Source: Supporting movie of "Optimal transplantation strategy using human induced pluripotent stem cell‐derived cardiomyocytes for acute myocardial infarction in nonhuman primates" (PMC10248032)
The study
The authors differentiate human induced pluripotent stem cells (hiPSCs) into cardiomyocytes (hiPSC-CMs), using CHIR99021, bFGF, IWP2 and their own saponin+ compound. They give the cells to macaques after a heart attack by intravenous, intramyocardial or intracoronary routes, and compare safety and effects on the heart.

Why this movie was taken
It is part of the basic description of the cells before transplantation. It appears to show a live culture of saponin+ compound-induced hiPSC-CMs in a dish, in one panel of colour transmitted light with no visible fluorescent marker; brown and yellow tones are not a reporter. In the protocol, cells grow on Matrigel and are selected in glucose-free, lactate medium on days 8 to 15. The day filmed, frame interval, magnification and scale are not stated, and no clock or scale bar is visible. The file has no descriptive caption; it is matched to the only movie cited in the text. The round darker spots are not identified by the paper.

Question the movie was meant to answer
How do the differentiated cells behave in culture without an applied stimulus, and does anything in the field change over time?

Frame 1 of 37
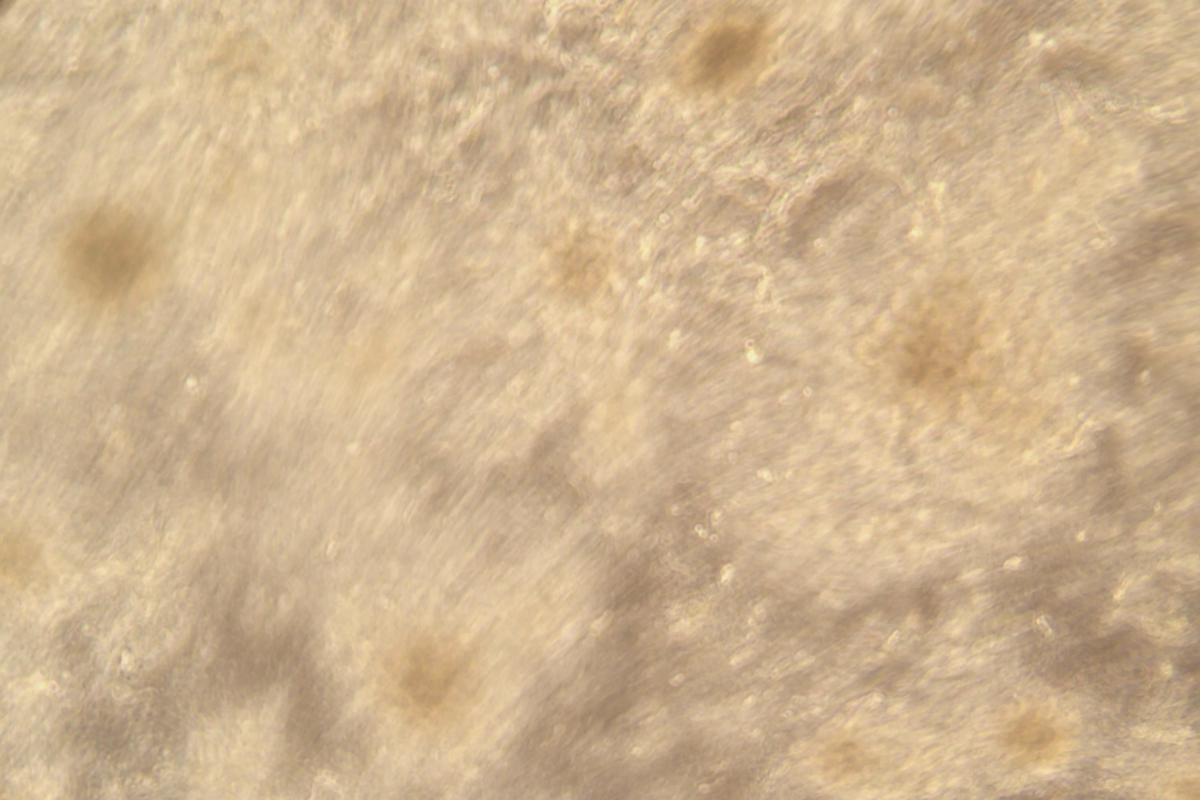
The differentiated cells form a dense, continuous sheet: no bare substrate shows between them, and a fine, streaked grain runs diagonally through much of the layer. That grain could be elongated cells lying side by side, but small refractile bodies among the streaks stay compact, so movement of the tissue during the exposure is at least as likely. Several rounded, denser spots absorb more light and have blurred edges, so they are probably places where cells have piled into mounds above or below the focal plane; clumped dead cells are another possibility. The refractile bodies could be rounded or dying cells and debris, as might be expected if lactate selection has taken place.

In other hiPSC-cardiomyocyte cultures, immature cells fire spontaneously. Membrane currents and calcium cycling by the sarcoplasmic reticulum work as coupled clocks that bring them to threshold (PMC13466060), calcium entry triggers further release, and myosin pulls on actin in the sarcomeres. Gap junctions pass the depolarisation on, so a joined sheet can shorten as one unit. With no stimulus applied, the movie asks whether these cells do this themselves. Without a calcium or voltage reporter, the only readout is displacement of the tissue. One frame cannot show whether the sheet is relaxed or contracted, so this is a positional reference, not proof of beating or cell identity.

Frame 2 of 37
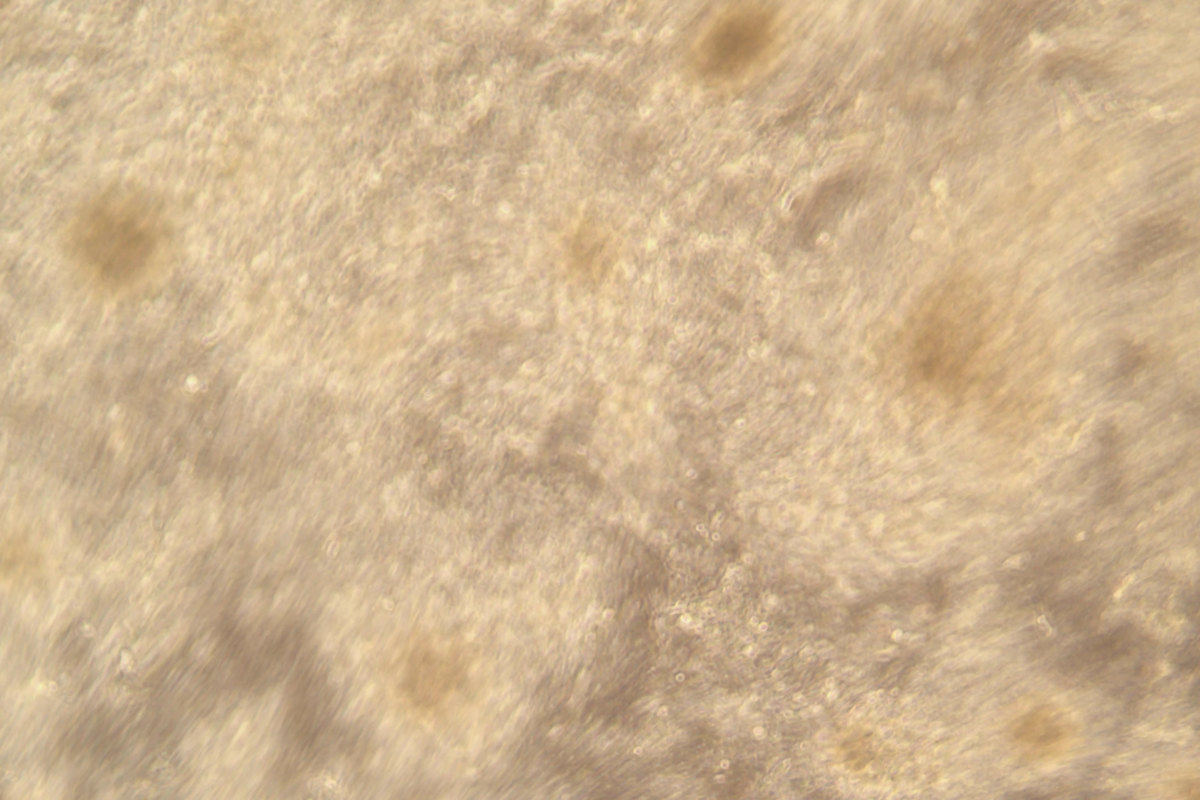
The sheet is deforming with no applied stimulus, most simply because its cells are contracting or relaxing while mechanically joined. The dense mounds shift the same way, toward the upper right, but by unequal amounts: the left and central ones clearly move, while the lower-left one barely does. Several refractile bodies stay put, so a bump of the whole dish is unlikely to explain this. Those bodies may sit on the substrate or on tissue that is not moving.

The streaked grain has largely given way to granular, rounded texture in the left-central sheet, yet persists or strengthens near the right edge. Much of that grain is therefore probably motion blur along the direction of travel, not fixed cell alignment, though a focus change as the layer thickens or lifts could contribute. Neighbouring regions may be at different phases of a beat. One interval cannot separate shortening from recoil, or show rhythm.

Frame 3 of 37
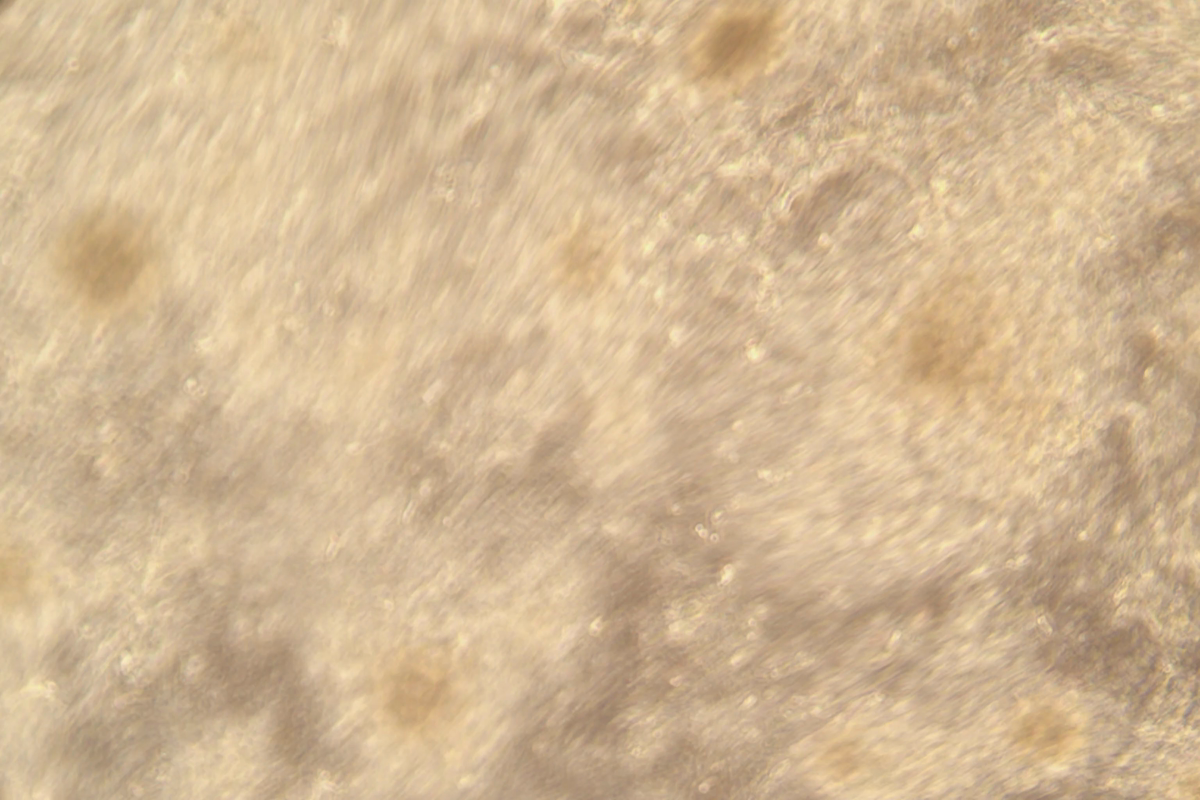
The sheet is lengthening, because its two sides now move apart, as expected if shortening and recoil alternate in mechanically joined cardiomyocytes. The left mound, which moved toward the upper right before, shifts toward the lower left, and the small central mound follows by about half as much. The lower-left mound, nearly still last time, now swings out clearly too. On the far side the right-edge folds and the larger lower-right mound move to the right, while the top and right-hand mounds hardly move. Some refractile bodies on the left stay put as tissue passes them, which again argues against a shifted dish.

Streaks return across the upper-left and central sheet, while the far right regains granular texture. That supports motion blur and suggests the right side has slowed while the left is still travelling. Conduction delay could produce this, but so could uneven stiffness or anchorage, with weaker regions pulled passively.

In cardiomyocytes, relaxation follows calcium reuptake and cross-bridge detachment, so this stretch may be relaxation. Pulling by cells outside the field could also stretch it, and one reversal is not yet a rhythm.

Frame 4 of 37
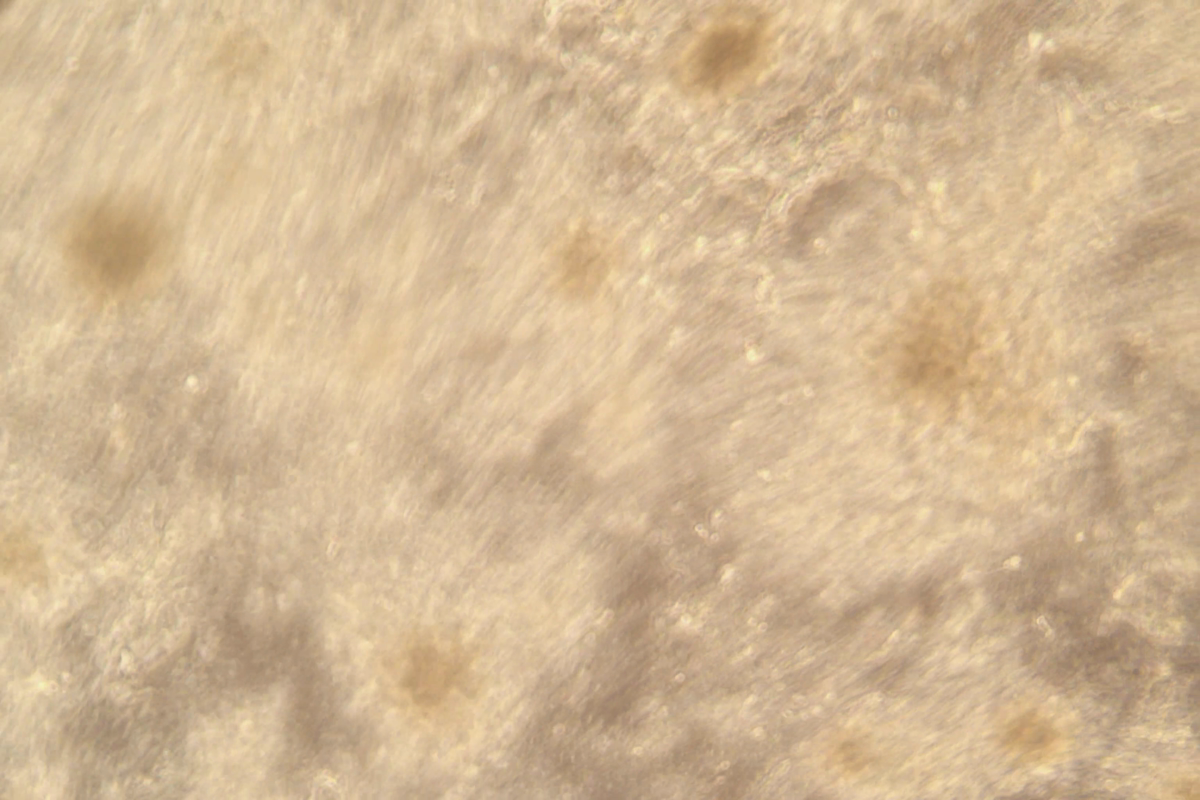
The sheet is now shortening: mounds on opposite sides move toward each other, which a whole-dish shift cannot produce. The left, left-edge and lower-left mounds travel toward the upper right. The larger lower-right mound moves left about as far, and the top and right-hand mounds move toward the lower left. The central mound moves far less, and several refractile bodies hold their places as the tissue passes them. The area of sheet in view falls by roughly 5%. Net inward movement is what active contraction of joined cells would give, probably through calcium-triggered pulling of myosin on actin. It also suggests that the previous stroke, when the sides moved outward, was mainly recoil.

The lower-left tissue has become granular while the upper-left and central sheet stays streaked, so regions probably still differ in speed or phase. The right-hand mound looks denser and broader, perhaps from compaction or from a focus change as the layer thickens.

A second reversal supports unstimulated, repeated beating, but with an unknown frame interval, neither rate nor regularity can be read.

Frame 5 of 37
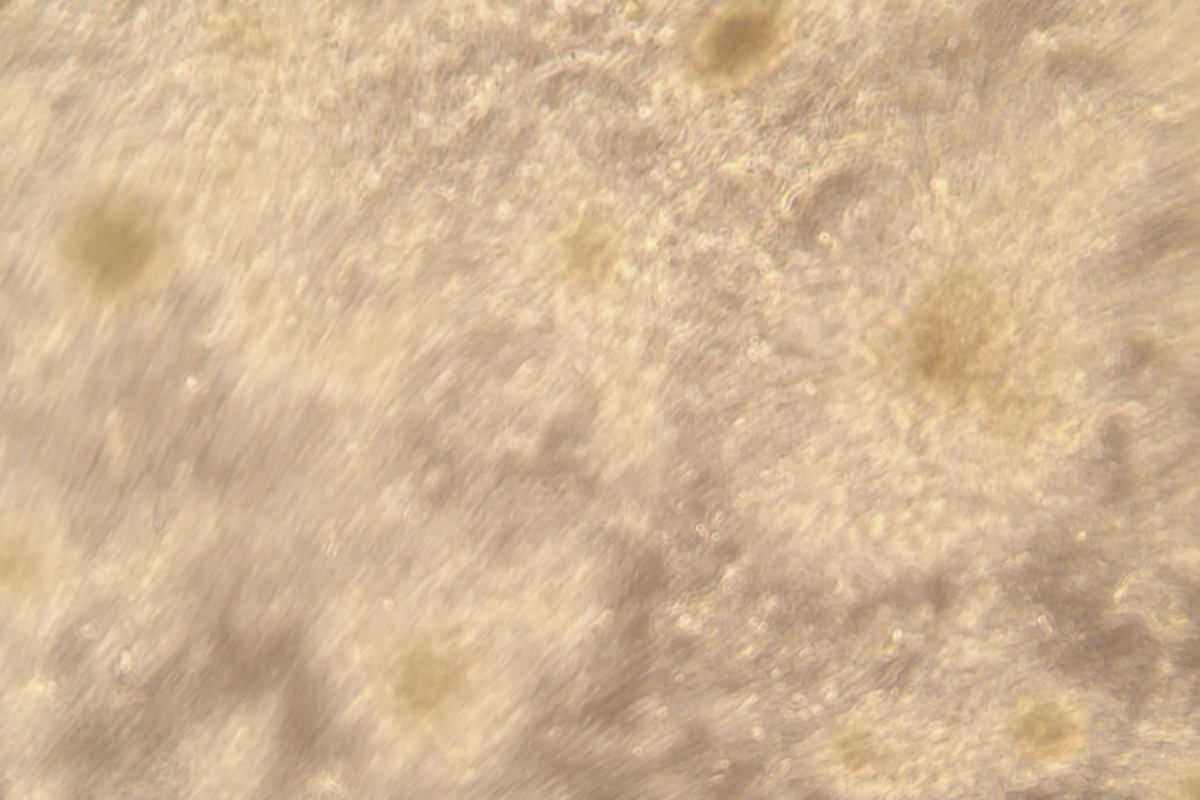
The sheet is now lengthening again, most likely as its cardiomyocytes relax and elastic tension stored during shortening pulls the tissue back. The top, central and right-hand mounds shift toward the upper right, while the lower-left and left-edge mounds drift slightly the other way. Tissue on opposite sides therefore separates, reversing the inward movement of the last interval, while several refractile bodies again hold their places. Underneath, calcium is probably being returned to the sarcoplasmic reticulum or extruded, letting cross-bridges detach.

The central and right-hand tissue has become granular, so it has probably slowed, whereas the lower-left sheet is newly streaked and still moving. The left mound has almost no net displacement despite streaked tissue around it; it may have advanced and turned back between frames. That would mean sampling is too coarse to follow each stroke, so the regional difference cannot be assigned to conduction delay rather than uneven stiffness. The right-hand mound stays dense as the sheet lengthens, which weakens compaction as the reason for its earlier darkening.

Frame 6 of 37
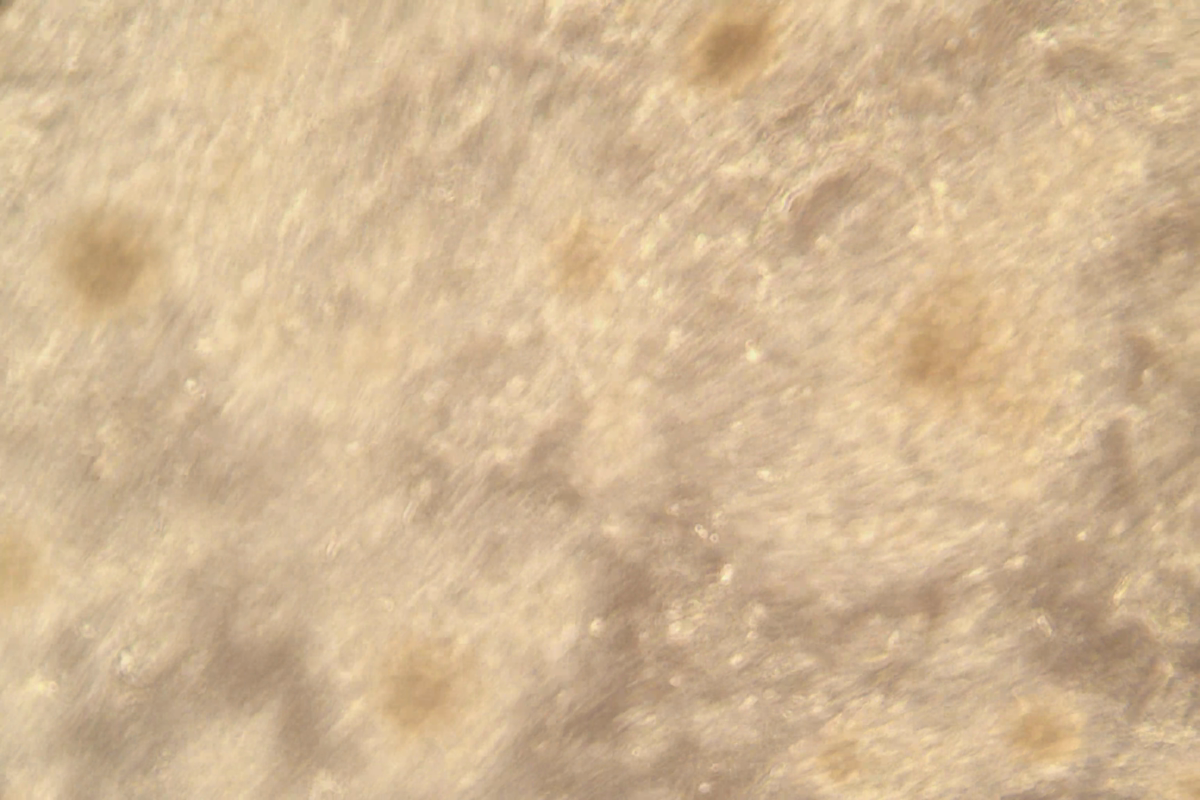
The sheet now travels almost as one piece, as expected when its cardiomyocytes are mechanically joined. The left, central, right-hand and top mounds all shift toward the lower left, the lower-left mound moves less far in a similar direction, and several refractile bodies again hold their places. For the top, central and right-hand mounds, this reverses the last stroke.

Because mounds on opposite sides move together, this interval shows little clear net shortening or lengthening. The left may still be recoiling outward while the right has already begun its next inward stroke; pulling by cells outside the field is another possibility.

The lower-left tissue has lost much of its streaking, while the centre and right are streaked again, so the latter are probably moving faster during this exposure. Streaks lie at a shallower angle on the right, where the mound's shift also has a larger sideways component, further supporting motion blur. Repeated reversals fit unstimulated beating, but calcium cycling and conduction remain inferred.

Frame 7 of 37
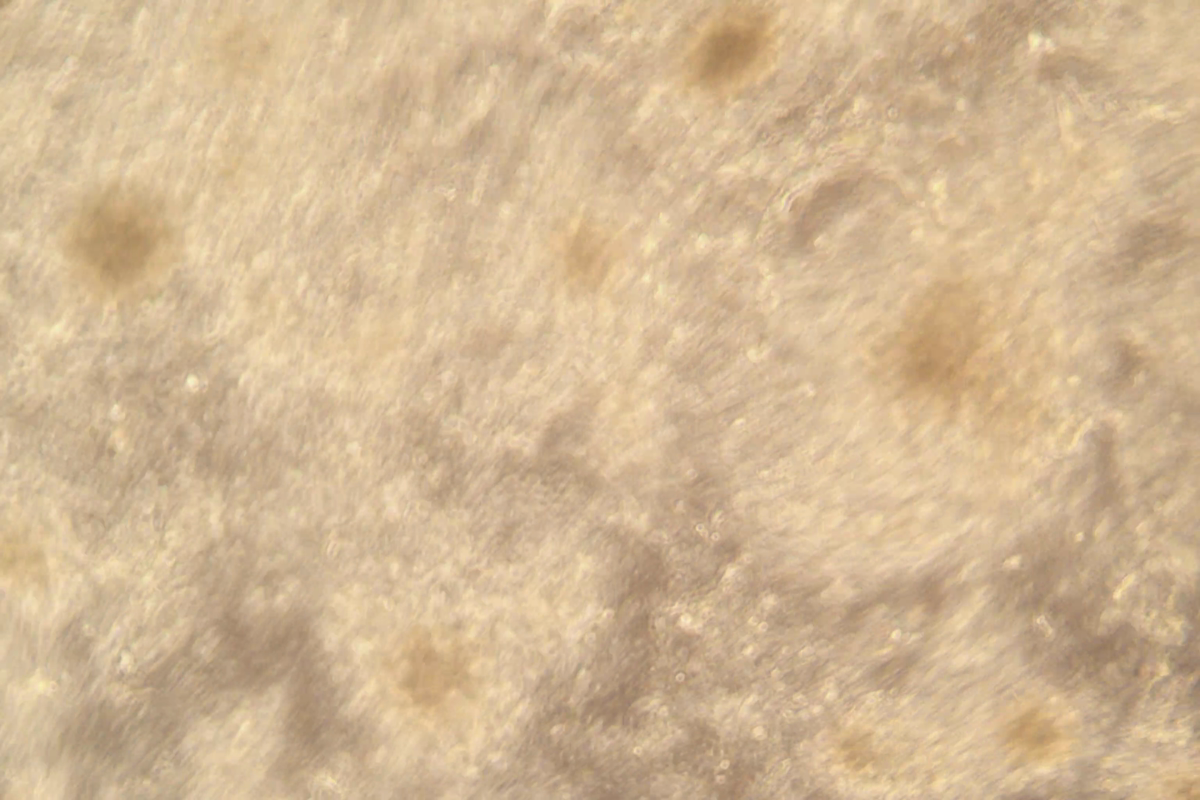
The sheet shortens again across the field, most simply because joined cardiomyocytes are pulling together in another unstimulated beat. The left, left-edge and lower-left mounds move toward the upper right, and the central mound goes the same way by about a third as much as the left one. From the far side, the dark folds near the right edge move clearly left and the larger lower-right mound follows less far. The top mound shifts only a little toward the lower left and the right-hand mound barely moves, while several refractile bodies on the left stay put as tissue passes them. This is much the same inward pattern as in frame 4, so the same outer regions seem to be drawn together repeatedly, which fits a recurring contraction better than random drift.

The lower-left tissue, especially above its mound, is now granular, so it has probably slowed near the end of its stroke or at a turning point, while the right side remains streaked and probably still moving. The right-hand mound again looks broader and denser, as it did in frame 4; this keeps thickening or a focus shift during shortening plausible. Calcium-triggered myosin pulling would explain the stroke, but neither calcium nor the spread of excitation is visible here.

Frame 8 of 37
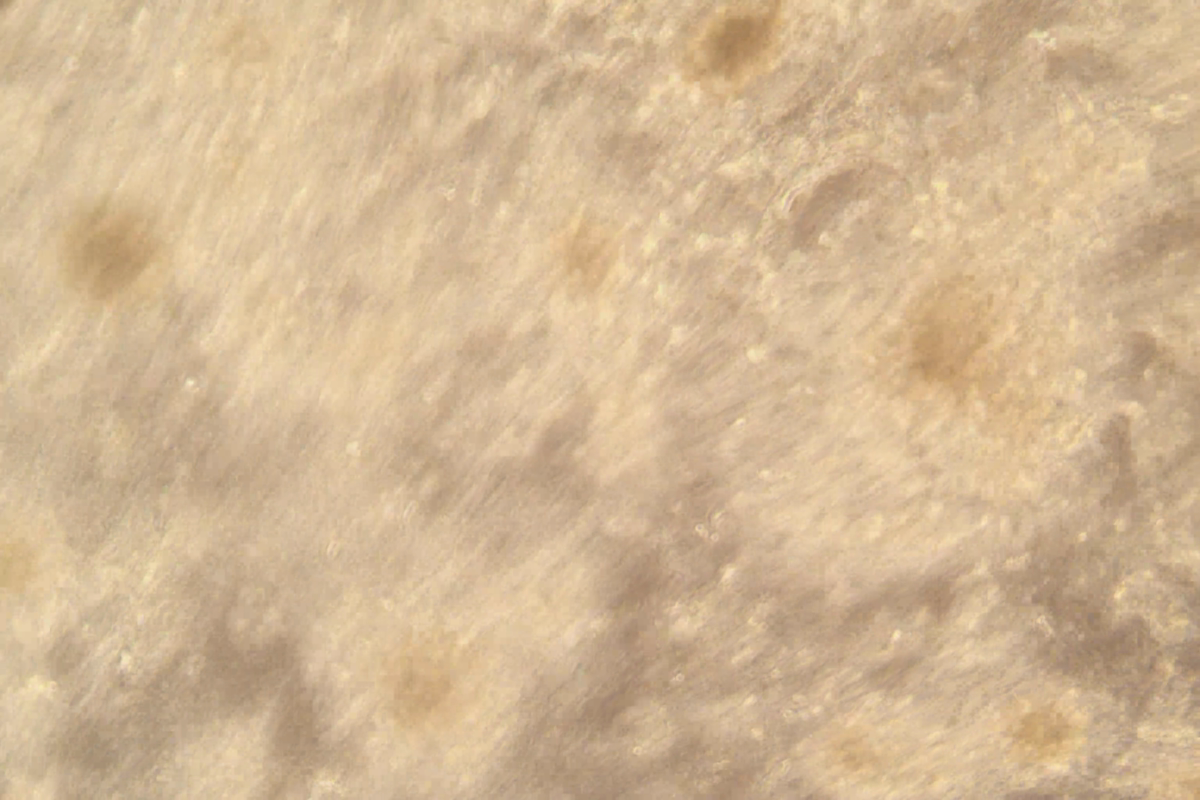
The sheet lengthens again, most simply because its cardiomyocytes are relaxing and the tension stored in the last stroke is pulling the tissue back. The left, left-edge and lower-left mounds move toward the lower left, while the top, right-hand and lower-right mounds and the folds near the right edge shift up or to the right. The central mound barely moves, and refractile bodies on the left again hold their places.

The lower-left tissue, granular a moment ago, is now smeared along its direction of travel and so probably moving fast, while the right side has regained granular texture and probably slowed. This closely repeats the inward-then-outward sequence of frames 4 and 5, strengthening the case for recurring unstimulated beats. The sampling may skip beats, however, so the repeat does not give a rate.

The right-hand mound now looks paler and narrower, unlike in frame 5, so thickening or a focus shift during shortening remains possible. Calcium removal and cross-bridge detachment would explain relaxation, but are not visible here.

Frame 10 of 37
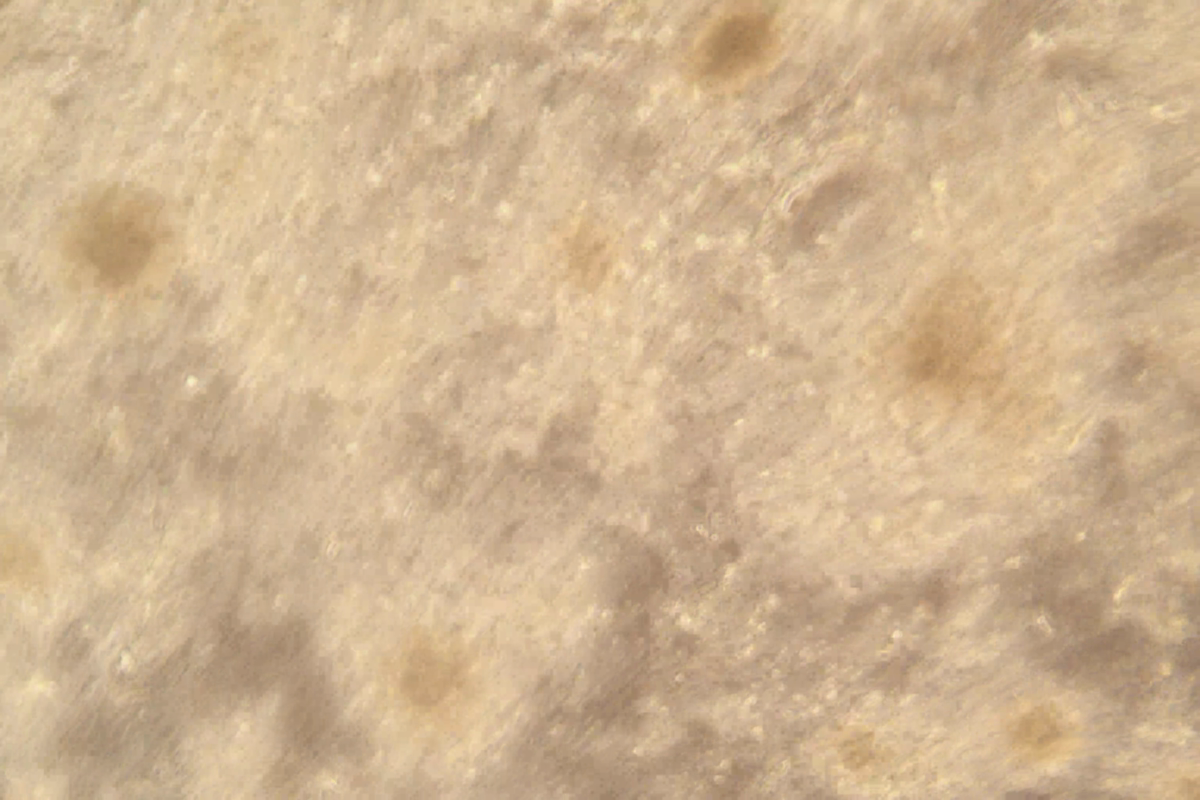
The sheet first shortens and then begins to lengthen again, with its regions out of step, most simply because joined cardiomyocytes pull on one another from different points in the beat. First the lower-left mound moves toward the upper right while the top, central and right-hand mounds shift toward the lower left, narrowing the tissue between them; the left mound barely changes. Then the left mound completes its inward move toward the upper right, while the central, top and right-hand mounds have already turned back outward, so the sheet as a whole is widening. A refractile body between the left and lower-left mounds stays put throughout.

The upper-left and central tissue ends granular, so it has probably slowed, while the far right becomes streaked and is probably moving faster. That could reflect excitation arriving at different times, but sparse sampling, uneven stiffness or passive pulling could give the same order. In other hiPSC-cardiomyocyte monolayers on rigid dishes, neighbouring patches contract with different time courses despite identical action potentials (PMC9299844), so a mechanical lag need not mean delayed excitation. Another inward stroke after outward recoil strengthens the case for recurring unstimulated contraction, probably driven by calcium-triggered myosin pulling, though the rate remains unknown.

